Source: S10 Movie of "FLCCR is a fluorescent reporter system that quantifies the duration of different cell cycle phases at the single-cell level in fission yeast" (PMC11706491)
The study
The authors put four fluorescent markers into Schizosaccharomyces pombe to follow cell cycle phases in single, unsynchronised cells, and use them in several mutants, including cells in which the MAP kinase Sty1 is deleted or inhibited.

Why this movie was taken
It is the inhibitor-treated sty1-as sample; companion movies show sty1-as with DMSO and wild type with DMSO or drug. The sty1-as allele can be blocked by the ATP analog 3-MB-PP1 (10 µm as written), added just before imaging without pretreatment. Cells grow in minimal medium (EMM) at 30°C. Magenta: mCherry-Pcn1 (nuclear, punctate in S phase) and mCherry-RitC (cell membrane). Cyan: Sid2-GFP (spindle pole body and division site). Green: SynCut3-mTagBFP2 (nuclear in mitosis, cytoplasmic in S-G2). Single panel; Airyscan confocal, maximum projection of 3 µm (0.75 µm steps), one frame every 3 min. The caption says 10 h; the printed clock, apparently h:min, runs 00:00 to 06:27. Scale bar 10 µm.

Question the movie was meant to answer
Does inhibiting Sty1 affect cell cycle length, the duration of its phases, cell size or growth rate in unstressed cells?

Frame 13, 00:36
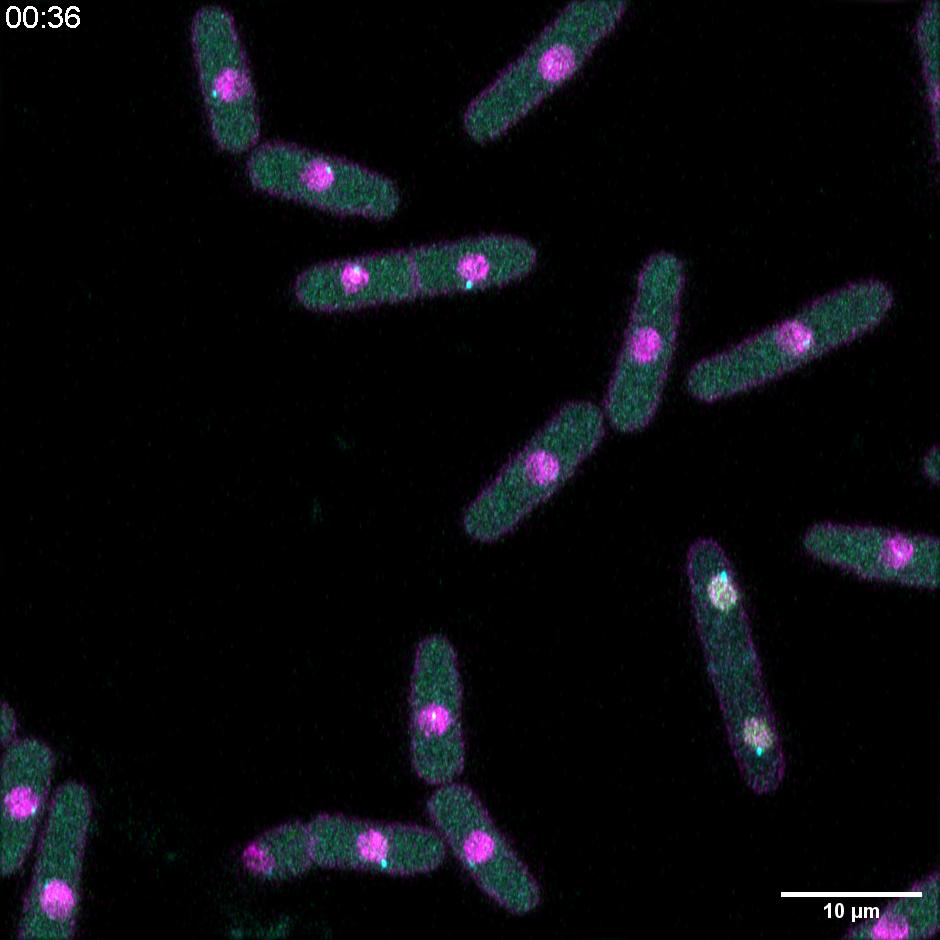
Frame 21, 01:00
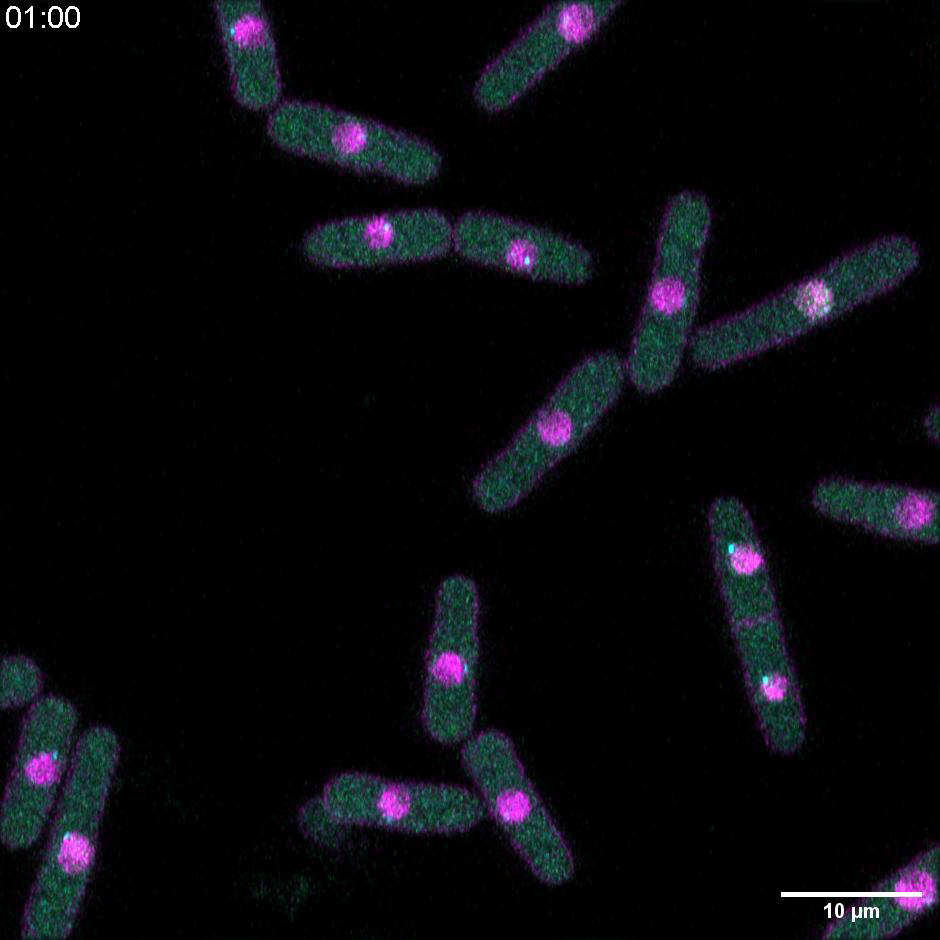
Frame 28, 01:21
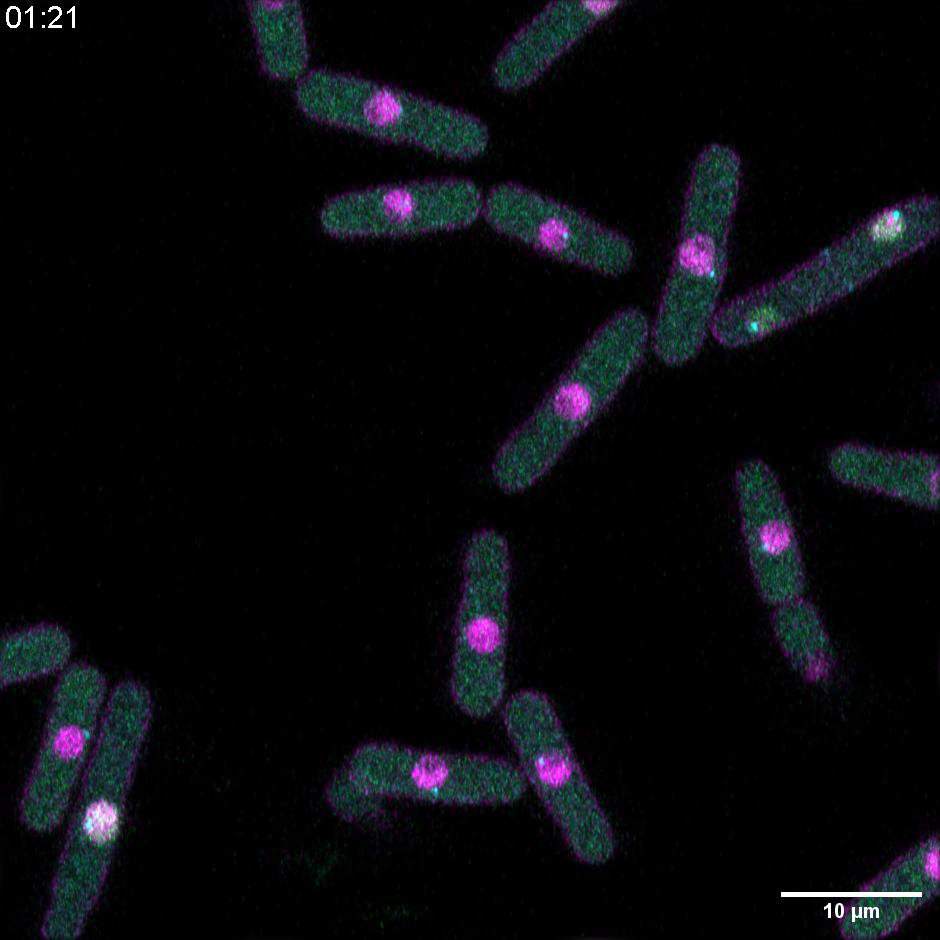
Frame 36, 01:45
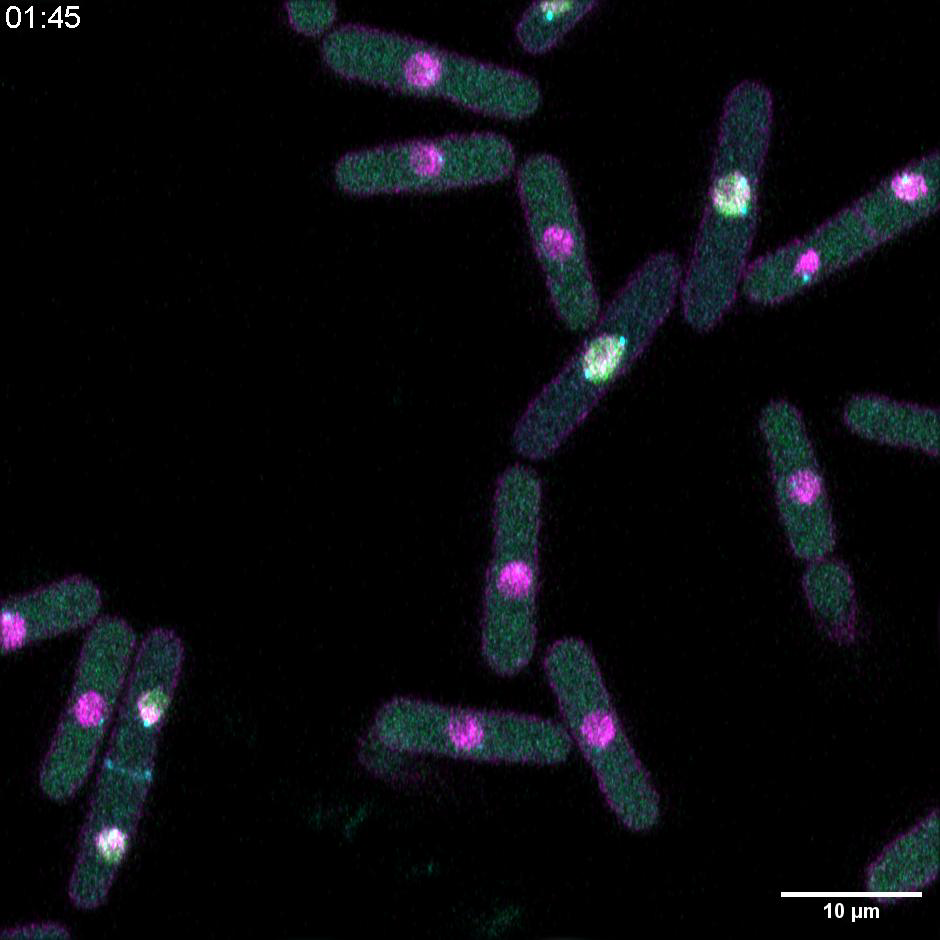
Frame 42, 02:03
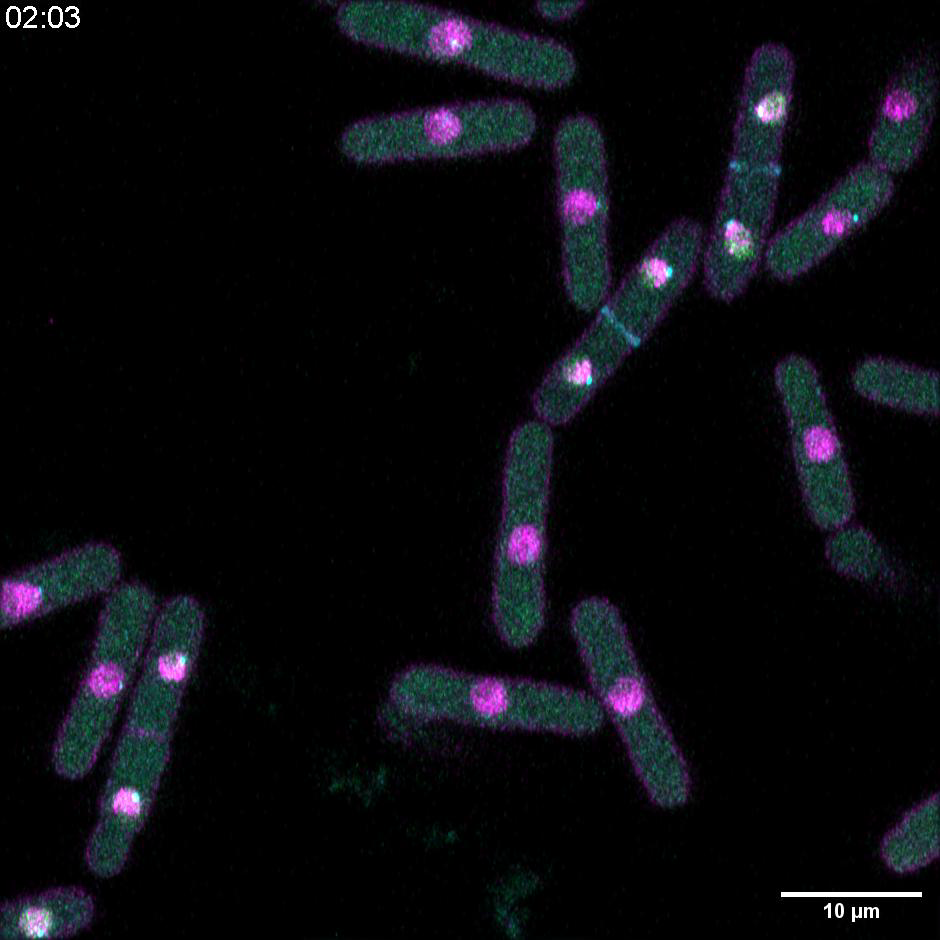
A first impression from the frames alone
Birth-to-mitosis time drops sharply between the first and second generation in the inhibitor. Seen: the horizontal cell took about 135-140 min from separation to nuclear SynCut3 (00:34 to about 02:51), whereas its daughter took about 75-80 min (about 03:43 to 05:00). The upper upright cell took about 140 min (00:40 to 03:00) and its daughter about 100 min (03:54 to 05:36). The central upright cell needed at least 170 min, its daughter about 84 min. Entry lengths also fell within these lineages, from about 18-21 µm to about 15-19 µm. Inference: an ordinary sizer shortens the cycle of cells born large, but the fall in entry length as well suggests a transient G2/M delay after drug addition, mounting or onset of imaging, followed by recovery. An average over the movie would hide such an adaptation. A right-hand lineage seems to show little change (about 120 min in both generations), so the effect may not be universal. Lineage links were made by eye in a drifting, crowding field.

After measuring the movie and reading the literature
Second-generation speed-up not general; selected families
Three picked families of drug-treated fission yeast did divide sooner in their second generation, but only 2 of the 6 mother-daughter pairs tracked automatically in this movie, and 7 of 16 in the control movies, show such a drop, so it is best read as chance, selection of slow mothers and ordinary size control, with a possible settling-in effect.

What counts most goes against the finding: among mother-daughter pairs with both cycles completed and tracked automatically, 2 of 6 in this movie have a shorter daughter cycle and 4 of 6 a longer one; in five other movies it is 7 of 16. A general drop between generations is not there.

The three families that the first reader picked do show it. The horizontal cell took about 174 min and its daughter 135; the upright cell about 190 (its start lies before frame 1) and its daughter 150; the central cell more than 156-168 and its daughter 126-141. Their entry lengths fell by about 0.3-3.5 um on straightened crops. But the right-hand family went from 171 to 177 and 183, and another from 141 to 147 and 162. Early and later cycles do not differ (173 min, n=3, against 157, n=13; p=0.34), nor does entry length trend with time (p=0.18).

The simplest reading is that slow, long mothers were selected and their daughters lay nearer the mean. Ordinary size control helps: shorter-born cells took longer here (rho=-0.54, p=0.025, n=17), though the relation is not significant in the other movies and absent in wild type with DMSO.

A start-up lag may add to this. Mitotic entries per nucleus were rarer in the first 90 min in 5 of 6 movies (12 early against 180 later events, ratio 0.47, pooled p=0.003; controls alone 0.48, p=0.013). I chose this test after looking; sisters are not independent; no movie is significant alone; untreated wild type goes the other way (1.8); and other early cells in the main movie grew normally at 3.4-4.5 um/h, although the central cell did not lengthen for 18 min. Some fields also began with several just-divided cells, which lowers the early rate with no delay at all. A test corrected for starting cell age was not run, and mounting, light and drug cannot be separated here.

The source paper pools all cycles and plots nothing by time or generation (Fig 5; S5; text). It reports larger cells after longer inhibition, 18.2 then 20.6 um, which argues against recovery to a smaller size. It is the only paper I opened. A true overshoot of entry size after acute inhibition is not excluded but unlikely (about 6%).

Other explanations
Transient G2/M delay from acute Sty1 inhibition, then recovery - about 10%. For: four lineages entered at about 18-20 um, daughters at about 16-18. Against: no population trend in entry length (p=0.18) or interval (p=0.34), 4 of 6 pairs lengthen, the earliest sisters entered at 96 and 99 min without unusual length (17.0-17.3 um), early low rate in other strains, and the paper's larger size after longer inhibition (18.2 um, then 20.6 um overnight; Fig 5E).

Start-up lag as the main cause - about 15%. For and against as above.

Drug effect independent of Sty1 - about 5%. For: WT drug has the longest first intervals (216, 249 min), and the paper's WT drug cycles are slower than WT DMSO (170.8 vs 160.4 min). Against: two cells, p=0.13; WT DMSO also has 198 and 213.

Rising growth rate - about 5%. For: median elongation 3.8, 3.9, 4.0, 4.2, 4.9 um/h over successive windows (n=2-8). Against: sty1-as DMSO (3.4 to 4.4) and WT drug (2.6 to 4.0) rise too, and it would not lower entry length.

Link or length errors: unlikely for the named cells, since overlays and crops agree; possible elsewhere in crowded areas.

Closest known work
The only paper opened is the source, PMC11706491: same cells and intervals, pooled over time; a between-generation comparison is what it leaves out, and mine is negative, so nothing new remains to claim.
Seen only as search listings, not opened, so leads and not tests: PMC7718758 (excitation light slows yeast growth with cumulative dose; here the rate is low early and rises); PMC5106388 (Sty1 and the Cdc42 polarity module); PMC6946801 (Rnc1, stress MAPK and division length). Size control in fission yeast is established knowledge.

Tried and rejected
First tracker lost most daughters at anaphase and was replaced. First segmentation runs returned nothing; two failed on a code error. An early entry detector missed the central cell's first mitosis (a check corrects it); the threshold moves that entry between 156 and 168 min. Automatic entry lengths below 12.5 um were dropped as mask failures. Growth windows hold too few cells for a sty1-specific claim. My earlier draft called a shared start-up lag the main cause and listed drops in 3 of 5 movies; counting all pairs (7 of 16, at least one drop in each movie) and the starting mix of cells did not justify that, so it is now a secondary possibility.

